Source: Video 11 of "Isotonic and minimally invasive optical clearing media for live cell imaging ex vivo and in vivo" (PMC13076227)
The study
The authors develop SeeDB-Live, an isotonic saline or culture medium containing bovine serum albumin. It is designed to reduce light scattering by matching the refractive index outside cells to that of the cytosol. They test it on cultured cells, organoids, acute brain slices and the mouse brain in vivo.

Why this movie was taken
It is part of the calcium imaging tests in acute brain slices. A 300-µm-thick olfactory bulb slice from a Thy1-GCaMP6f mouse (postnatal day 13) was imaged by one-photon confocal microscopy at 100 µm depth. Mitral/tufted cells express the calcium indicator GCaMP6f (greyscale, brighter when calcium rises). No stimulus is applied. Left panel, labelled Control: normal artificial cerebrospinal fluid (ACSF). Right panel, labelled SeeDB-Live: SeeDB-Live in ACSF; slices were perfused with it for 1 h for clearing. The panels appear to show the same region, but the caption does not say so. The printed clock runs from 0 to 58 s, about 1 s per frame. No scale bar is given.

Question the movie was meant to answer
What mitral cell structure and spontaneous calcium activity can confocal microscopy detect at this depth in each medium?

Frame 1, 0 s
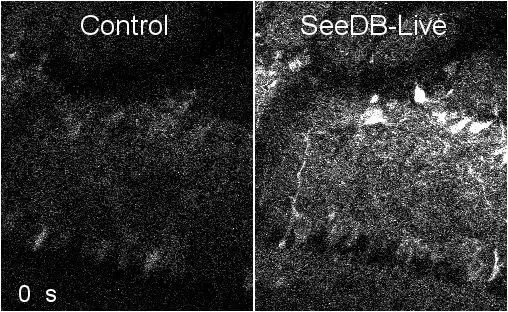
Mitral and tufted cells are the output neurons of the olfactory bulb. Each normally sends one primary dendrite across the external plexiform layer into a glomerulus, where olfactory nerve axons excite it, and spreads lateral dendrites that meet inhibitory granule cells. A slice lacks odour input, but from other work these neurons can fire spontaneously, and glutamate released in a glomerulus can recruit its sister cells together. Spikes open calcium channels, and GCaMP6f reports the calcium rise, which decays over hundreds of milliseconds or more, so frames about 1 s apart catch bursts rather than single spikes.

In SeeDB-Live, several strongly fluorescent cell bodies line one border of a broad, grainy neuropil band, probably the external plexiform layer, and thin dendrite-like processes cross it. The rounded hazy areas beyond those cell bodies may be glomeruli, which would make the cells tufted and place the mitral layer at the opposite border, but this orientation is tentative. In ACSF, the neuropil is dim and only a few blurred patches stand out.

Reduced scattering probably explains much of this difference, though higher resting calcium could also brighten cells. One frame cannot separate steady fluorescence from activity; only rises and falls over time can.

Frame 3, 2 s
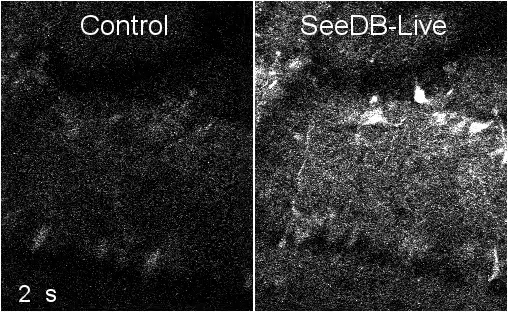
One cell in the SeeDB-Live row is probably coming out of a spontaneous burst. Its soma stays strongly fluorescent through 1 s, then dims clearly by 2 s, while the cell right beside it stays bright. The tissue keeps its place and fine structure does not soften, so this looks like calcium falling in a single neuron as firing stops and pumps and exchangers clear the ion. The steady neighbour could be firing on, but its soma is display-saturated, so it could also hold a high baseline and hide its own falls.

Dendrites are harder to read. The long process crossing the neuropil loses a little contrast from 0 to 1 s, before the soma dims, and no more by 2 s, so its change is not tied to this cell. A thinner process near the dimming cell fades, while a short process beside the large triangular soma becomes visible at 2 s. Mitral and tufted cell spikes are known to invade lateral dendrites, where calcium triggers glutamate release onto granule cells, but such thin processes sit close to the noise.

In ACSF, the blurred patches show no clear transient.

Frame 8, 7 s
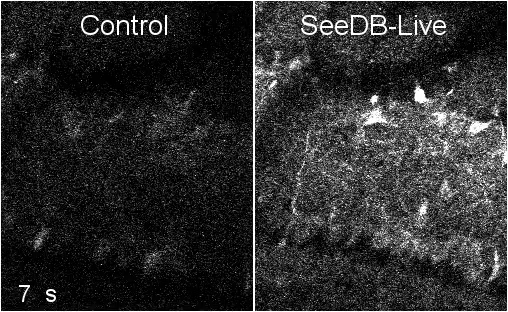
A group of mitral/tufted cells probably fires a shared burst at 7 s in SeeDB-Live. Two cell-body-sized patches inside the neuropil band, not distinguishable at 6 s, light up together, and several patches along the border opposite the bright row brighten with them. The tissue does not shift, so movement is unlikely. Near-synchronous calcium rises like this could come from sister cells sharing a glomerulus, where glutamate spillover and gap junctions are known to couple them, but at one frame per second I cannot tell which fired first or whether they share input. The scalloped look of that border fits a mitral layer, which would make the two inner cells tufted or displaced mitral cells (PMC7485133), though this remains tentative.

Earlier, a soma in the bright row, probably the one that dimmed by 2 s, brightens again at 3 s and is dim by 4 s, as if firing in brief bursts. A rounded cell near the foot of the long process also flashes at 3 and 6 s, without the inner pair.

The main ACSF patches hold steady, but at 4 s an inner streak and a rounded patch near the lower border brighten faintly for one frame, a possible transient close to noise.

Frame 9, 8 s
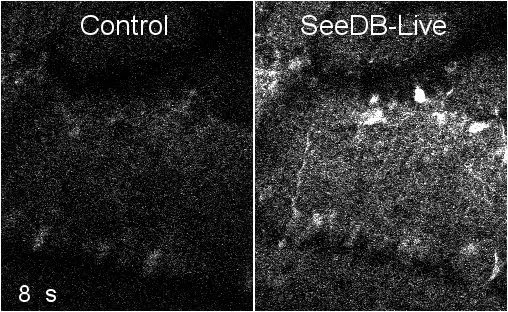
The burst in the two inner SeeDB-Live cells is over within about a second. Both were absent at 6 s, lit at 7 s and are back in the neuropil background at 8 s. That fits a few spikes followed by quick calcium clearance, since GCaMP6f can decay within several hundred milliseconds. The wider fluorescence along the tentative mitral border also falls, while different patches there now stand out: one near the foot of the long process and another, rounder one farther along. Most large somata in the opposite row stay bright, so a focus shift remains unlikely.

Different cells along the border are therefore probably active from one second to the next. Activity could be passing between them through shared glomerular input, or they could be firing independently; two frames cannot tell. My "shared burst" at 7 s was therefore brief rather than the start of sustained group firing.

The ACSF patches persist without a clear transient.

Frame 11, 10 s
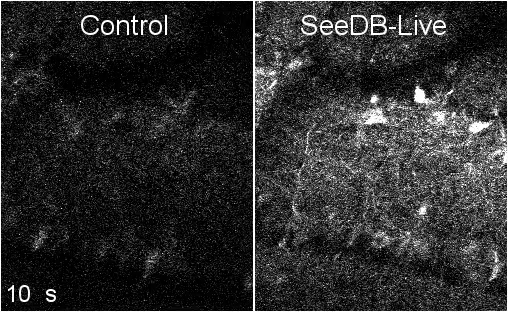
One of the two inner neurons that lit at 7 s fires again at 10 s in SeeDB-Live, this time without its partner. The smaller cell, nearer the tentative mitral border, was not distinguishable at 8 or 9 s, then stands out sharply in exactly the place it occupied at 7 s, while the larger cell stays near background. The pair is therefore not always active within the same frame. Border patches beneath the active cell brighten with it, as they did at 7 s, so it may share excitation with these probable mitral cells, although coincidence remains possible.

The rounded cell near the foot of the long process is back to background by 9 s, so its flash at 8 s was brief too.

From the border a thin process seems to climb across the band toward the triangular soma, as a mitral primary dendrite would. Calcium entering with backpropagating spikes could reveal it, but it sits close to the noise.

The bright row holds steady. In ACSF, a branched structure at the upper border is slightly clearer, still near noise.

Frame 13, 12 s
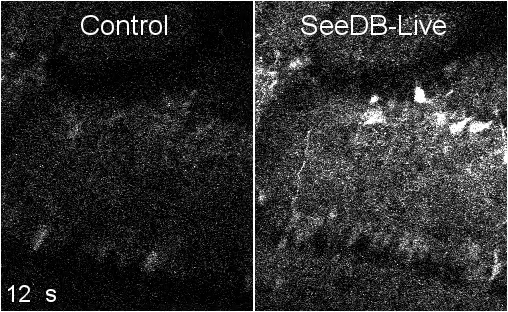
A neuron in the SeeDB-Live bright row fires again, probably the cell that dimmed by 2 s and flickered at 3 s. Its soma is barely above the neuropil at 10 s, partly raised and streaky at 11 s, then strongly fluorescent at 12 s, while the bright cell beside it hardly changes. Such a fast, large rise in one cell fits a burst of spikes opening calcium channels, and its return after a quiet spell supports intermittent bursting.

The inner pair fires almost in sequence. As the smaller inner cell fades at 11 s, its larger partner, quiet at 10 s, brightens, and border patches beneath them stay raised. A delay of about a frame could arise if common glomerular excitation drives the two at slightly different times, or the two bursts could be independent. A rounded cell near the foot of the long process also lights at 11 s, with a slightly darker centre as expected if GCaMP6f is excluded from the nucleus, and largely fades by 12 s. It flashed at 8 s without the pair, so common drive need not include it.

The process climbing toward the triangular soma is lost by 12 s, so its link to activity stays unproven. The ACSF patches show no clear transient.

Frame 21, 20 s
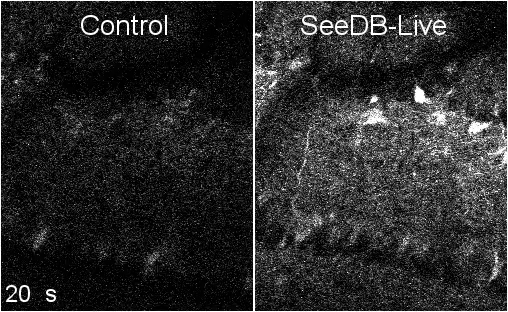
Most neurons keep firing in brief, staggered bursts. The bright-row cell that fired at 12 s is still partly raised at 13 s and back in the SeeDB-Live neuropil background by 14 s, where it stays through 20 s while its neighbour stays bright. Its calcium thus falls over about two seconds, and the quiet spell that follows could reflect intrinsic burst-and-pause firing, known in mitral cells in slices (PMC8982644), or inhibition.

Along the tentative mitral border, a rounded cell far from the long process brightens at 13 s, is dim by 14 s and returns at 18 s. The rounded cell near the foot of the long process flashes at 15 s. At 16 s the smaller inner cell lights without its partner, showing a short tail toward that border, then is gone at 17 s, as a larger tapered body at the foot brightens strongly for one frame. This order need not mean transmission, and the foot evidently holds at least two neurons that fire at different times.

The process below the triangular soma is now visible in most frames, which favours a steadily fluorescent dendrite. The ACSF patches show no clear transient.

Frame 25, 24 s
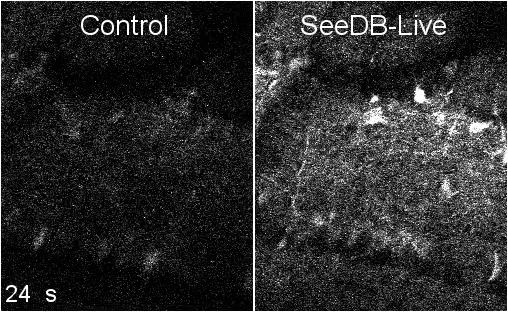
Inner cells and the tentative mitral border are active together in two brief episodes in SeeDB-Live. At 21 s both members of the inner pair light weakly, the smaller as an elongated body and the larger as a fainter patch, while a cluster of border patches beneath them brightens; by 22 s the pair is gone and the cluster is dimmer. At 24 s the larger cell fires strongly without its partner, with a short process visible, while that cluster and the rounded cell near the foot of the long process rise again. The pair therefore fires together at times, as at 7 s, and separately at others, as at 10 and 16 s. The border cluster accompanies either cell, so some of these neurons probably share intermittent glomerular drive, though chance overlap remains possible. The tissue stays in register, which argues against a shift.

A thin, bent process just below the bright row appears at 22 s, persists faintly at 23 s and is hard to trace by 24 s. Calcium entering with spikes that invade a lateral dendrite could explain it.

The ACSF patches flicker slightly without a clear transient.

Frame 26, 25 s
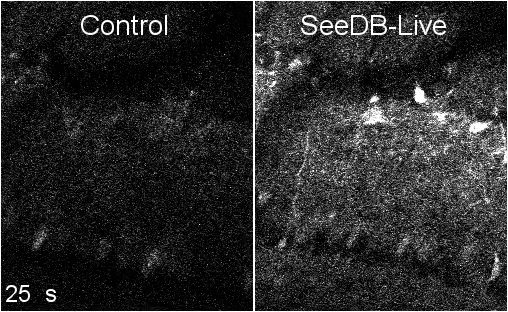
The second joint episode has ended within about a second in SeeDB-Live. The inner soma active at 24 s falls back into the neuropil together with its short process, which suggests that calcium had risen in both compartments of one neuron, as when spikes invade the proximal dendrite. The main patch near the foot of the long process also fades, leaving only a small spot beside it. The bright row and the long process remain visible, so calcium clearance after a brief burst explains this better than a focus shift.

Along the tentative mitral border, the broad active cluster gives way to dimmer, narrower bodies slanting into the neuropil band. These could be mitral somata tapering into primary dendrites, which would support the proposed orientation, though they are barely above noise. Falling together fits shared drive ending, but one frame per second cannot exclude coincidence.

In ACSF, similarly slanted patches persist along the lower border without a clear transient.

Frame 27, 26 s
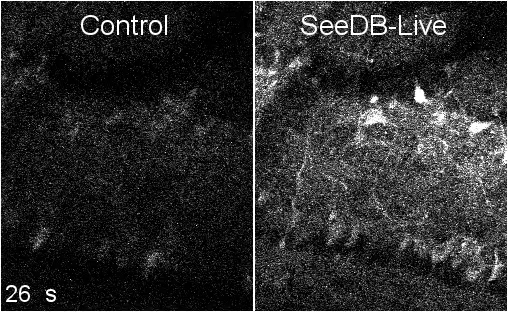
The mitral/tufted network in SeeDB-Live probably enters its broadest joint activation so far. Rounded bodies along the tentative mitral border, dim at 25 s, rise together across the stretch farthest from the long process, and an elongated cell nearer that process lights as well. Several thin, curved processes become traceable in the neuropil, including arcs just beneath the bright row. Spikes spreading from many somata into primary and lateral dendrites would raise calcium in all these compartments within one frame, and shared glomerular glutamate could recruit the cells. The inner pair stays quiet, so this group differs from the border cluster that brightened with the pair at 7, 21 and 24 s, perhaps because it is driven through another glomerulus.

The tissue keeps its place and steady structures do not soften, so movement explains the joint rise poorly. The thin processes are less secure, since each is close to the noise and not all connect to an active soma.

The ACSF patches show no comparable rise.

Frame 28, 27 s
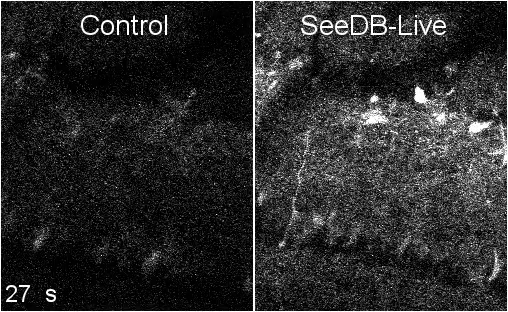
The broad activation at 26 s has gone within about a second in SeeDB-Live. The rounded bodies along the far stretch of the tentative mitral border sink back toward the neuropil, leaving a slanted body and a dim neighbour, and the thin arcs beneath the bright row and within the band are lost. Calcium clearance after a short shared burst explains this best: the tissue stays in register, and steady structures such as the compact spot near the foot of the long process remain in place.

The long process looks more continuous than at 26 s, but its contrast rises only slightly, so little can be read into it beyond a steadily fluorescent dendrite sampled with few photons.

A rounded cell near the foot of the long process brightens at 27 s as the far group fades, as it did without them at 8, 15 and 24 s. It is probably firing separately, perhaps on its own intrinsic rhythm or through a different glomerulus. The ACSF patches show no clear transient.

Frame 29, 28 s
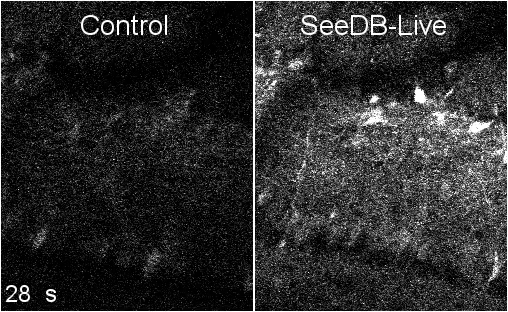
The larger inner neuron probably fires weakly on its own at 28 s in SeeDB-Live. Its patch, near background at 27 s, rises just above the noise in the place where it flashed at 7 and 24 s, while its smaller partner stays dark. A few spikes in one cell, too few to recruit its usual companions, could produce this.

The rounded cell near the foot of the long process is lost within a second, so its burst at 27 s was again brief; the small compact spot beside it persists as in earlier frames and is probably a steadily fluorescent process. The slanted body farther along the tentative mitral border spreads into a broader, softer patch, perhaps calcium in neighbouring cells.

The long process looks more broken than at 27 s, but its contrast is almost unchanged and the tissue does not shift, so the gaps are noise rather than dendritic calcium falling or the plane moving.

The main ACSF patches persist without a clear transient.

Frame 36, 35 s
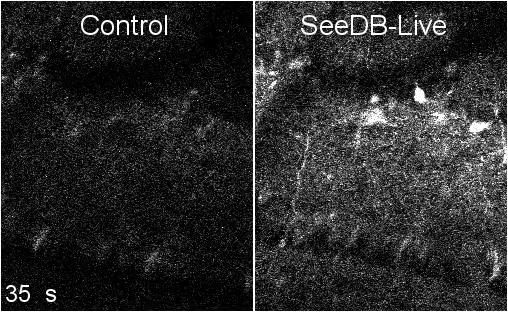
The two inner neurons that fired together at 7 and 21 s do so again at 34 s in SeeDB-Live. The smaller is absent and the larger at most faint at 33 s; both are strongly fluorescent at 34 s as patches on the tentative mitral border beneath them brighten. By 35 s the smaller is lost and the larger barely visible, as expected of a brief burst. The smaller cell, nearer the border, also lit at 30 s without its partner, as at 10 and 16 s, so the two can fire separately. Shared glomerular input could recruit both at times while each keeps its own firing, though coincidence remains possible.

Also at 30 s, a rounded border cell appears with a darker centre, consistent with GCaMP6f outside the nucleus, and it is gone by 32 s.

The tissue stays in register throughout, so calcium explains these flashes better than movement. The long process is somewhat fainter at 33 and 34 s than at 35 s, opposite to the inner pair, so it probably belongs to another neuron. The main ACSF patches show no clear transient.

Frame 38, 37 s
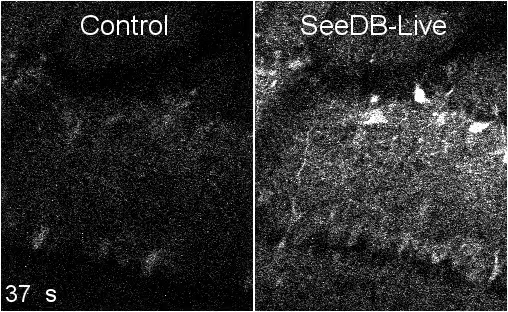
Activity along the tentative mitral border of the SeeDB-Live slice moves from one group of cells to another. A broad patch around the foot of the long process brightens modestly at 36 s and is gone by 37 s, when the far stretch lights up instead: a compact body stands out beside a rounded one with a darker centre, consistent with GCaMP6f kept out of the nucleus. This is the stretch that lit together at 26 s, again without the inner pair, so these cells may form a group with its own glomerular input. Staggered bursts in separate groups could produce this order, which need not mean transmission. A small patch beside the triangular soma also brightens sharply at 36 s and is dim again at 37 s, perhaps a brief burst in a small cell there.

The compact spot near the foot seems to extend by 37 s into a thin process reaching toward the long process, but this is close to the noise. The tissue does not shift, so the switching between groups is probably calcium.

The main ACSF patches persist without a clear transient.

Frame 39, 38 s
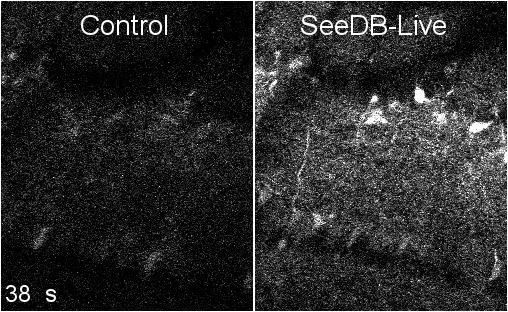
Activity along the tentative mitral border of the SeeDB-Live slice shifts back toward the long process. The compact body and the rounded one with the darker centre, lit in the far stretch at 37 s, both sink into the neuropil by 38 s, as the rounded cell near the process's foot becomes strongly fluorescent beside the compact spot. Calcium clearing from one group while another neuron bursts explains this, and flashes in the same place at 8, 11, 15, 24 and 27 s make it a repeatedly firing cell, never lit for more than about a frame or two. The larger tapered body next to it stays dim, so the two are separate neurons.

The small patch beside the triangular soma also brightens again, more weakly than at 36 s. With the tissue in register, a second brief calcium rise is likelier than a structure moving into the plane.

The long process looks sharper in its lower part, but it does not follow the rounded cell's flashes in a consistent way.

The main ACSF patches show no clear transient.

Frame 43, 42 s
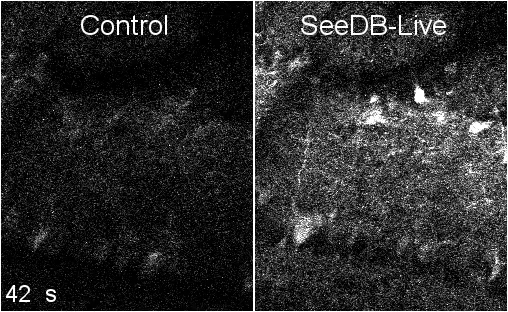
A mitral cell at the foot of the long process fires its strongest burst yet in SeeDB-Live. The tapered body that flashed at 17 s is faintly raised from 39 to 41 s, then jumps at 42 s into a large, bright soma with an arm reaching toward the compact spot. Renewed spiking on top of incompletely cleared calcium could produce this stepwise rise. The arm lies where the rounded cell lit at 38 s, so it may be that cell, partly active, rather than a lateral dendrite.

The long process meets this body as a primary dendrite would, but does not brighten with it, so the link is unproven.

At 40 s the smaller inner cell flashes moderately without its partner, as at 10, 16 and 30 s, while rounded border cells appear. Fine processes beneath the bright row at 42 s could be active lateral dendrites, but they are near the noise.

In ACSF, a compact spot in the probable glomerular region, visible throughout, brightens about twofold at 39 s and is back to its usual level by 40 s, probably a brief calcium transient.

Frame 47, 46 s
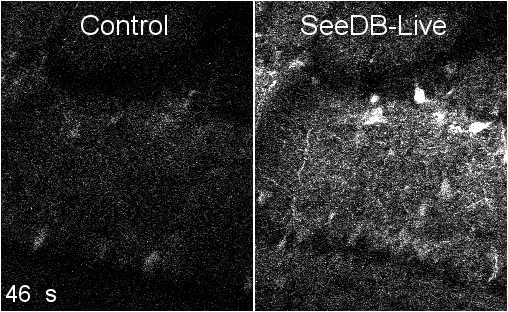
The two inner neurons that fired together at 7, 21 and 34 s do so again at 46 s in SeeDB-Live. Both are dark at 45 s, then light up as patches on the tentative mitral border beneath them brighten modestly. Repeated joint flashes make chance overlap less likely and favour shared excitation, perhaps from one glomerulus, though the input itself is not seen. The tissue stays in register, so movement explains it poorly.

The strong burst at the foot of the long process ended quickly. The tapered body loses most of its extra fluorescence by 43 s, recovers partly by 45 s and is back near background at 46 s. The first fall fits calcium clearance and the partial return weaker firing. The arm weakens and recovers with the body, as a dendrite would, but it overlies the rounded neighbouring cell, so its origin stays open.

The main ACSF patches show no clear transient. At 44 s, however, an inner streak brightens faintly in nearly the same place as at 4 s, with a second weak patch closer to the border. The spacing resembles the inner pair, so these may be the same cells barely detected, but both are close to noise.

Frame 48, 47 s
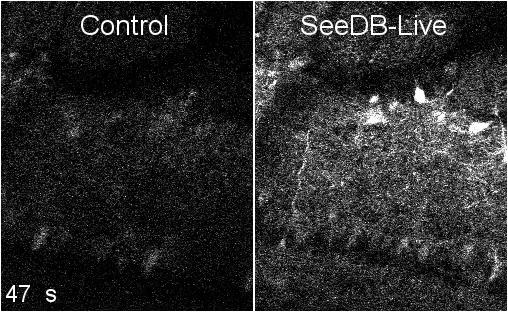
The joint burst of the two inner neurons is over within about a second in SeeDB-Live. Both cells fall back into the neuropil by 47 s, as at 8 and 35 s, which fits brief firing followed by rapid calcium clearance. The broad patch on the tentative mitral border beneath them also gives way to a few separate rounded or slanted bodies, probably individual mitral somata.

The tissue does not shift between these frames and steady structures keep their sharpness, so the fall is mainly calcium leaving the cells, although one frame per second gives only an upper limit on how fast. The long process becomes slightly clearer as the pair goes dark, which again suggests that it belongs to a different neuron.

The small body beside the triangular soma brightens again, close to its level at 36 s, after being near background at 46 s. Repeated one-sided rises in a field that stays still support brief bursts in a small tufted or periglomerular-region cell, though its identity is a guess. The ACSF patches show no clear transient.

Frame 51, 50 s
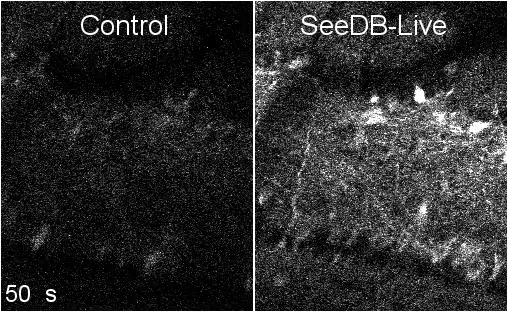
The inner pair and a broad group of cells on the tentative mitral border fire together at 50 s in SeeDB-Live, the widest joint event so far. The smaller inner cell, dark from 47 to 49 s, stands out strongly as an elongated body, and its larger partner rises weakly in its usual place, the fifth time the two are lit in one frame. Border cells beneath them brighten, but the strongest border rise is in the far stretch, which lit without the pair at 26 and 37 s. Two groups that usually fire apart are therefore active together here, through common excitation, spread between groups or chance. The tissue stays in register, so movement does not account for it.

Before this, the rounded cell near the foot of the long process brightens at 48 s, is brighter at 49 s and fades by 50 s, so that region is again active at a different time. At 50 s, a thin vertical process and fine strands beneath the bright row also appear. They could be dendrites carrying calcium, but they are near the noise.

The ACSF patches show no clear transient.

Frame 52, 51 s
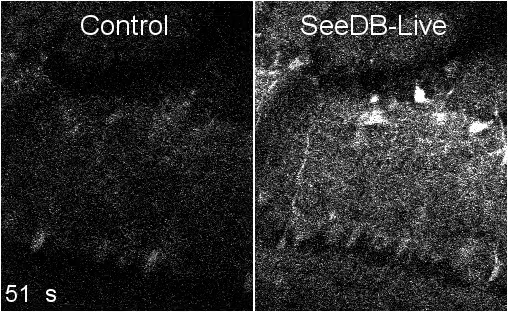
The joint burst of the inner pair and the border cells is ending in SeeDB-Live. The smaller inner soma drops within a second to a faint remnant in the same place, its weaker partner is back in the neuropil, and the broad far stretch of the tentative mitral border sinks with them to a dim haze. This is expected if pumps and exchangers have cleared most of the calcium in all of them after one short episode, and it fits shared excitation ending, though coincidence remains possible.

The vertical process and the strands beneath the bright row are lost in the same second. Since the tissue stays in register, their loss together with the somata leaves dendritic calcium as a possible reading, but they are too close to the noise to prove it. Slanted bodies, probably mitral somata tapering toward their dendrites, reappear nearer the long process, as they have in other quiet moments.

In ACSF, the two main patches look narrower and better defined, without a clear transient.

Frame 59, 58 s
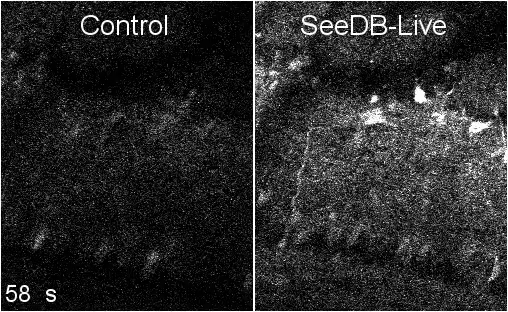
Two neighbouring neurons at the foot of the long process are active in SeeDB-Live. The tapered body rises at 52 s, is broad at 53 s, dims by 54 s, brightens again at 55 and 56 s, and returns to background by 58 s, less brightly than at 17 and 42 s. At 56 s the rounded cell beside it flashes strongly and supplies the brightest part of the arm toward the compact spot, so what looks like one soma with a dendrite is probably two cells. Several seconds of raised fluorescence suggest repeated or prolonged firing in the tapered cell.

Cells in the far stretch of the tentative mitral border light at 55 s and stay raised at 56 s while the inner pair is dark, as at 26 and 37 s, which supports a group with its own input.

At 58 s the long process can be followed past the now-dark body to a small, steadily fluorescent slanted patch beside it, so it may belong to that cell rather than to the tapered one.

The bright row holds steady. The main ACSF patches again show no clear transient, so only SeeDB-Live lets individual bursts be followed here, although a difference in the slice's own activity is not excluded.

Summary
Mitral and tufted cells carry the olfactory bulb's output. Their spikes admit calcium, GCaMP6f reports it, and clearance dims the cell again. In SeeDB-Live, a row of probable tufted cells stays strongly fluorescent beside the presumed glomeruli, while cells within the neuropil band and along the opposite, tentative mitral border flash without a stimulus. One row cell switches between bright and dim at 0–4 s, peaks at 12 s, fades by 14 s and shows no comparable burst afterwards. The same two inner cells flash together at 7, 21, 34, 46 and 50 s, usually for about a second, as border patches beneath them brighten; at 10–11 s they fire one after the other, and at other times singly. Border cells in the stretch farthest from the long process form another group, rising together at 26, 37, 50 and 55–56 s. At the foot of the long process a tapered cell bursts strongly at 17 and 42 s and more weakly at 52–57 s, while a rounded neighbour flashes repeatedly at other times. The tissue stays in register, so calcium rather than movement explains the flashes; flicker of thin processes is mostly close to noise. In ACSF, a few blurred patches persist, a spot in the probable glomerular region brightens once clearly at 39 s, and faint inner rises at 4 and 44 s are near noise.

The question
Partly answered. In SeeDB-Live, confocal imaging at 100 µm detects individual somata, thin dendrite-like processes (0, 27, 58 s) and brief spontaneous calcium rises in single cells (12, 42 s) and in groups (7, 26, 50 s). In ACSF it detects dim neuropil, about three times fainter, blurred patches probably representing somata in both borders, a faint branched structure, one probable transient (39 s) and two doubtful ones (4, 44 s). Detection is therefore clearly better in SeeDB-Live. The movie does not show whether clearing alone is responsible. A burst as strong as the 34 s one, dimmed threefold but not further blurred, should still have been detectable in ACSF, so stronger scattering losses, a different focal plane or less firing must contribute. The glomerular outlines match between panels, so the region is probably the same, but the recordings are not simultaneous and the cells not confirmed identical. Dendritic calcium remains unproven because of noise.

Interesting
1. The inner pair is lit together in five frames, where about one would be expected by chance if the two fired independently, yet the smaller cell also flashes alone at 10, 16, 30 and 40 s and the larger at 24 and 28 s. They may share a glomerulus while keeping independent firing. High confidence in the joint flashes, low in the cause. Paired recordings with dye filling, then glutamate receptor or gap-junction blockers, would test it.

2. The bright row is not an obvious product of SeeDB-Live. Averaged over time, ACSF shows dim, blurred patches in the same band, and in the paper's two-photon movie a bright tufted row is present in ACSF before and after SeeDB-Live. High resting fluorescence in these cells, made visible by clearing, is therefore likelier than damage from the medium, though a change in resting calcium is not excluded. Moderate confidence. Ratiometric imaging and washout on the same cells would help.

3. The border seems divided into groups. Cells beneath the inner pair follow its activity (correlation 0.64 with the larger cell, 0.77 with the smaller), whereas the far stretch follows it weakly (0.09 and 0.34). Separate glomerular inputs could explain this, with 50 s as an occasional joint event. Low to moderate confidence, given the frame rate and few events. Faster imaging with tracing of primary dendrites to their glomeruli would test it.

